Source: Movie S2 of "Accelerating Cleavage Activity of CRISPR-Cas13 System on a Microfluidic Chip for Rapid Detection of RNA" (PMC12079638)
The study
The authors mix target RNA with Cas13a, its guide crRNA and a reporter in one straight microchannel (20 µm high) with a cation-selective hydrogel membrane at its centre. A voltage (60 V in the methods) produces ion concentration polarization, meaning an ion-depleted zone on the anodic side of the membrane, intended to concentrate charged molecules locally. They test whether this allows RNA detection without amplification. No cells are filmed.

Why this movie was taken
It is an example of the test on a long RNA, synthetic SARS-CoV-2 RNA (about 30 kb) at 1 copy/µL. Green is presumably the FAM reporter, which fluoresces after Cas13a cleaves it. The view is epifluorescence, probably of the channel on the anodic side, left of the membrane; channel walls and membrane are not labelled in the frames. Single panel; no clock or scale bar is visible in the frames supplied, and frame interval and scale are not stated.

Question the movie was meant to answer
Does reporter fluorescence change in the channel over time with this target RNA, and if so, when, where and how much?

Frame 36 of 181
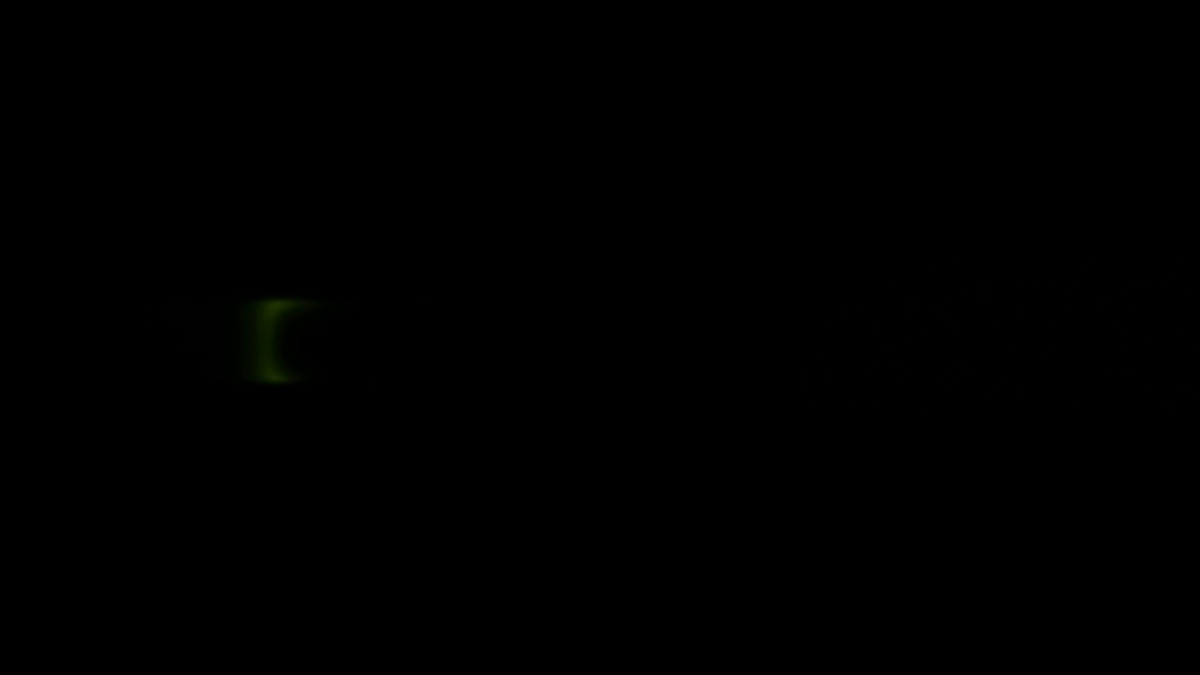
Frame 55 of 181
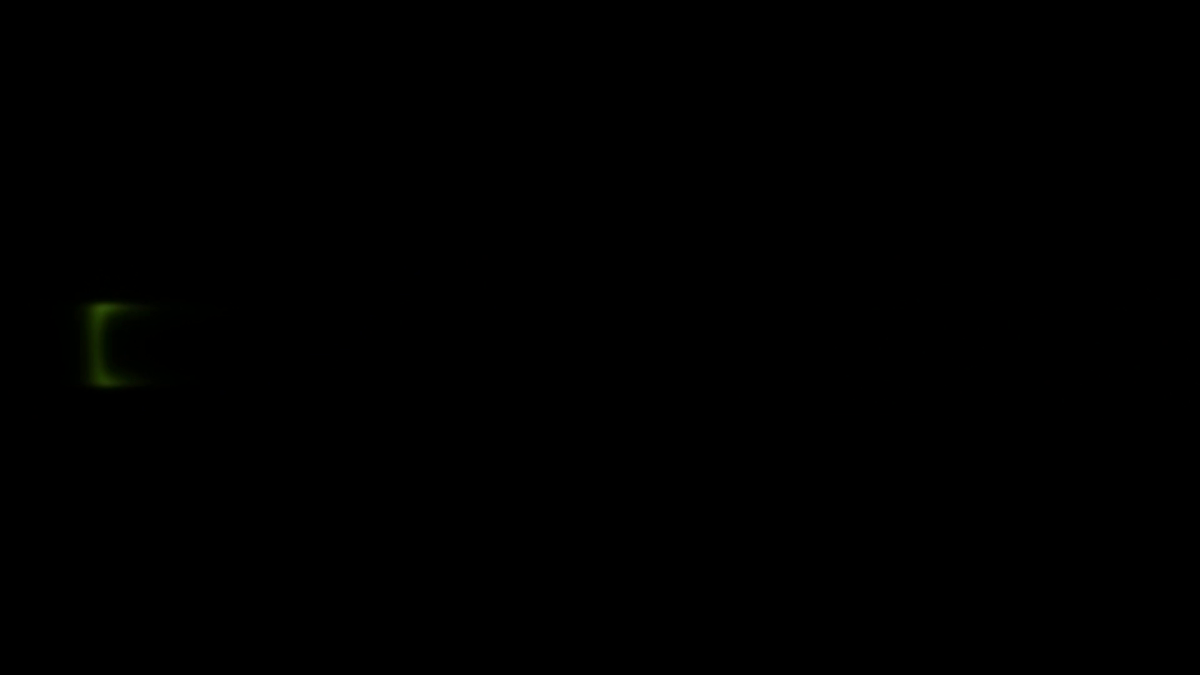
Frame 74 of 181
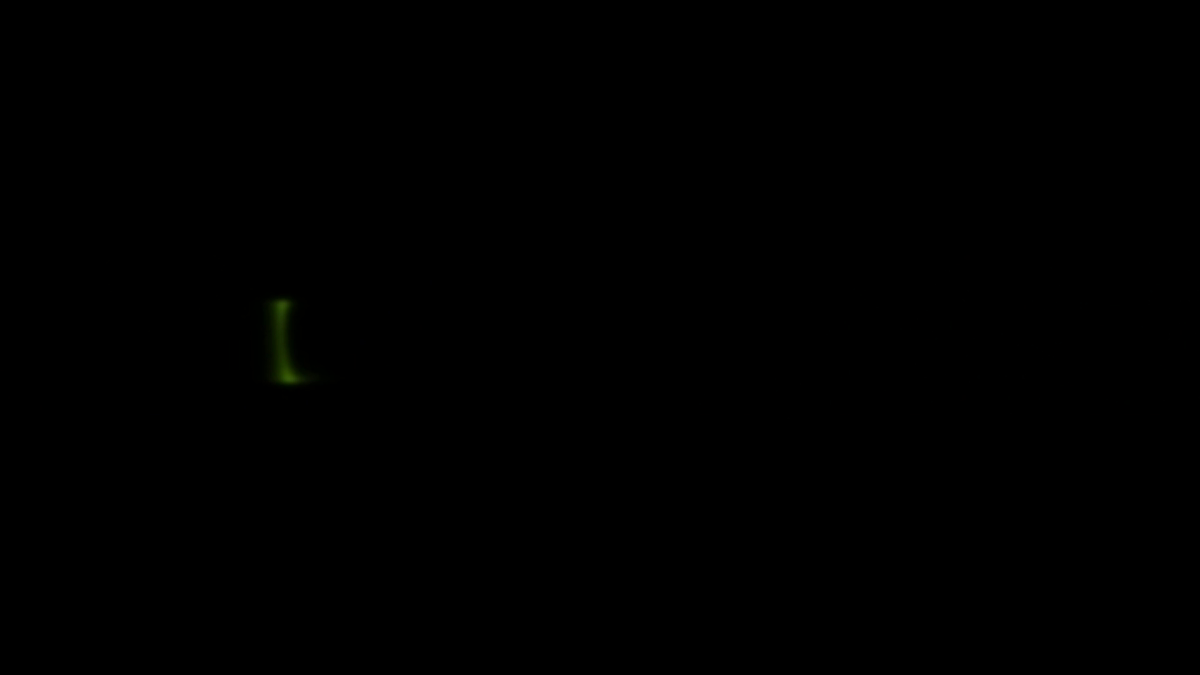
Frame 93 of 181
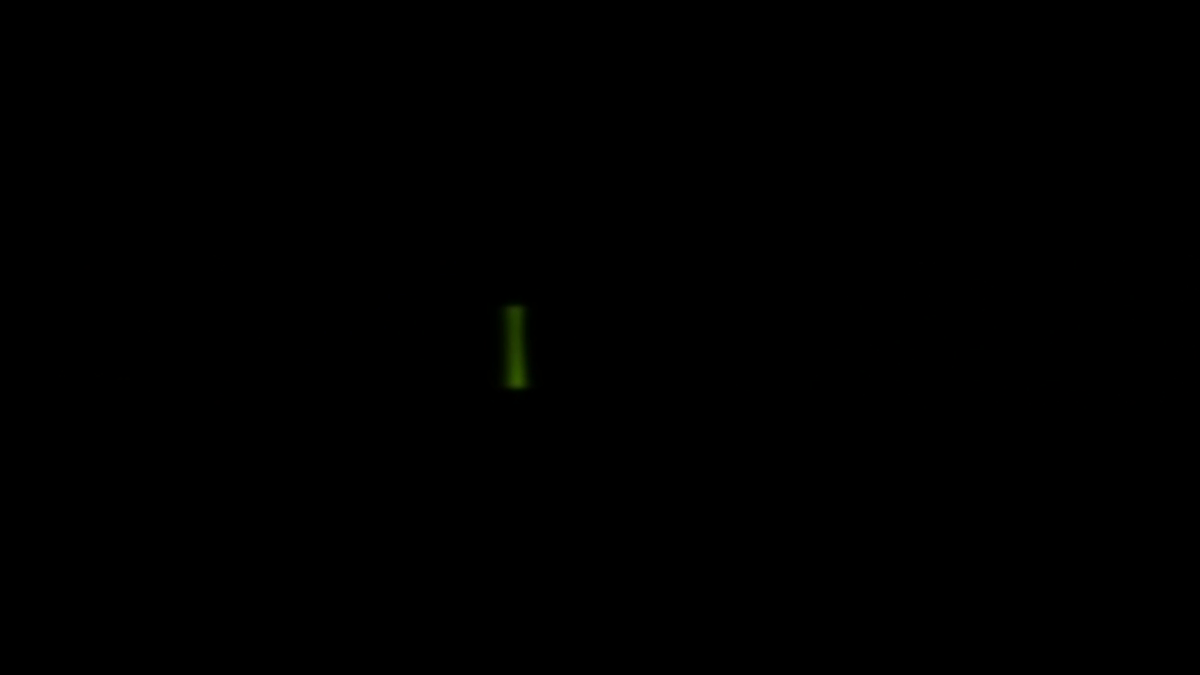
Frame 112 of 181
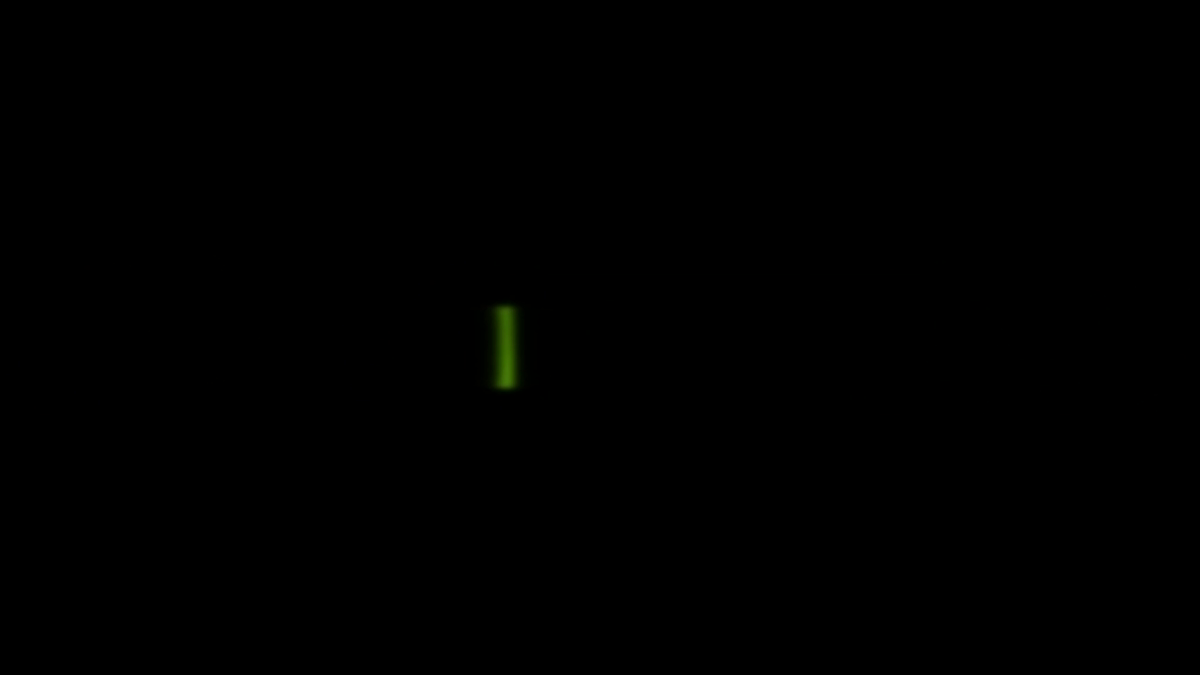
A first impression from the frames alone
FAM gain is decoupled from front speed: the fast early front collects little net signal, while the slower late front gains most. Seen: the band moves outward at about a quarter of a channel width per frame up to frame 47, yet total signal rises only about a third to frame 44, then dips and ends near its starting level by about 93-99. From about 100 to 150 the plug advances at only about a tenth of a channel width per frame, yet its signal multiplies several-fold at nearly constant width. Inference: if the advancing edge simply swept up uniformly bright, partly quenched reporter, gain per distance travelled should stay about constant. It rises strongly instead, so pure sweeping fits poorly. New fluorophore made in place (Cas13a cleavage after a lag), or bulk flow delivering more reporter later, fits better. This is the strongest evidence inside the movie beyond simple sweeping, but it does not show that the target caused the rise.

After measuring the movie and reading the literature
Late glow gain does not follow plug travel
In this virus-RNA test the glowing plug stalls in brightness while it still travels and then brightens steeply, and in both virus movies (2 of 2), but not in the microRNA movie, the steep part comes after the plug has straightened from a C into a bar; the cause is untested.

Untested first: no control movie, tracer or flow measurement is available, so no cause is shown here. The test I could run, gain rate against plug shape, supports a shape link in 2 of 3 movies and contradicts it in 1.

Does light gained by the reporter plug track how far it moves? In Movie S2, no. Signal reaches 125 at frame 44, falls to 84 by 78, recovers to 112 by 100 and reaches 424 by 150, while on-screen speed falls from about 19 to 8 px per frame. Frames with the plug at the same camera position show the same pattern, so static illumination is not the cause. Movie S3 repeats it; Movie S1 does not.

The reader's contrast is overstated. Over frames 27-44, at the same high speed, the plug gained 5.96 per frame, close to the late 6.24; per distance the late gain is 2.5 times greater, against sixfold in the reader's window. A stage pan covers frames 48-100; in S3 a fixed spot shows the plug still advancing during such a pan.

That constant sweeping fails is therefore fair. That new fluorophore explains it is not established, and in the virus movies another correlate exists. In 2 of 2, the steepest gain comes after the plug has changed from a C with trailing arms to a bar, first below 2.5 px curvature at frame 81 in S2 and 117 in S3. The one pictured control is still a C at 120 s. Against this, both virus plugs gained early while C-shaped, S2 stayed slow for about 20 frames after straightening, S1 behaves oppositely, and the mean control stays low to 180 s. A transport or trapping change is my leading inference at about 40%.

Target-triggered cleavage is unlikely in this run. The anodic channel holds about 0.026 copies, plausible inflow adds about 0.1 at most, and one active enzyme would make under 1 nM in 50 s (flow and turnover assumed). Seven concentrations show no dose order, although all seven means end above control. Target-independent cleavage in a concentrated plug remains a serious rival, and a related concentrator kept gaining only when enzyme was present.

The paper already plots the lag in time, calls it a retardation phase and says long-RNA detection is not statistically reliable. What is left as new is modest: signal against travel, and a time order with plug shape in two runs. Scoring plug shape in every control and running a non-cleavable bright tracer without target would test it.

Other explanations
1. Target-triggered Cas13a cleavage after a lag (authors' reading): under 5% for this movie. The anodic half channel holds 26 nL, 0.026 copies at 1 copy/µL; an assumed 100 µm/s inflow for 150 s brings 0.06. One active enzyme at an assumed 1000 turnovers/s for 50 s makes 0.6 nM in 130 pL, against 400 nM starting reporter. S11 shows no dose order over seven concentrations, with 0.1 copy/µL as high as 100,000. FOR: 7 of 7 synthetic series end with means above the control mean; 4 of 7 mean maxima exceed the noise line, though the authors count only 0.1 copy/µL as clear of it.
2. Target-independent cleavage by concentrated Cas13a or contaminating nuclease: about 30%, alone or mixed. FOR: it should accelerate as enzyme and reporter concentrate, and needs no target or shape rule. AGAINST: at a published background of 6 per M per s and an assumed 1000-fold enrichment only 1.5% of reporter is cut in 50 s; the mean control curve flattens.
3. More bulk inflow late without a trapping change: about 15%. Constant inflow plus sweeping predicts a late/early per-frame gain ratio of 0.42-1; observed 1.05 from frames 27-44 or 2.6 from 36-47, and the flat interval cannot be constant inflow. Flow not measured.
4. Display, shading or pan only: about 10%. Position matching rules out static shading as the source of the later rise in S2; focus and clipping are not excluded for the dip.

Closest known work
Nearest: PMC12079638 (source; opened) already plots the lag and rise in time. Left as new: the comparison with distance, and the time order of straightening and steep gain in 2 of 2 SARS-CoV-2 movies.
PMC6050343 (ISAAC-12; opened, passages): concentrates MMP-9, substrate and 5-FAM product; the negative control brightened from free dye and stopped rising after about 5 min while enzyme samples continued. Same: concentration alone gives signal. Differs: no moving-front or shape analysis. It also favours real product formation as a cause of continued gain.
PMC9506297 (ICP chip; opened, passages): fluorescein without reaction rises about linearly or reaches a plateau by concentration. No flat-then-steep curve.
PMC13527167 (LUCas; opened, passages): no-target LbuCas13a background rate; no electrokinetics.
PMC7703567 (ITP-CRISPR; opened, passages): co-focuses Cas12, target and reporter in about 100 pL with no-template controls; pre-amplified target.
PMC9967745 (opened, one passage): not informative here.
PMC11044107, PMC13702527: search summaries only, not opened.

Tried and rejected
Static vignetting as the whole explanation: rejected by position-matched totals. 'No gain while C-shaped': rejected, since both SARS-CoV-2 movies gain early as a C. 'Bar shape means gain' as a general rule: rejected by Movie S1, Spearman +0.70. Constant gain per frame: rejected by the flat interval of about 44-100. Tracking fixed marks in Movie S2 during the pan: no reliable track. Tracking in Movie S1: failed; the tracker followed plug light, then lost it. Using the S3 spot's fading as a flat-field map: rejected, low counts clipped. Literature searches for front accumulation and concentrated enzyme assays: no report found of this kink against front distance; search is limited to open titles and abstracts.

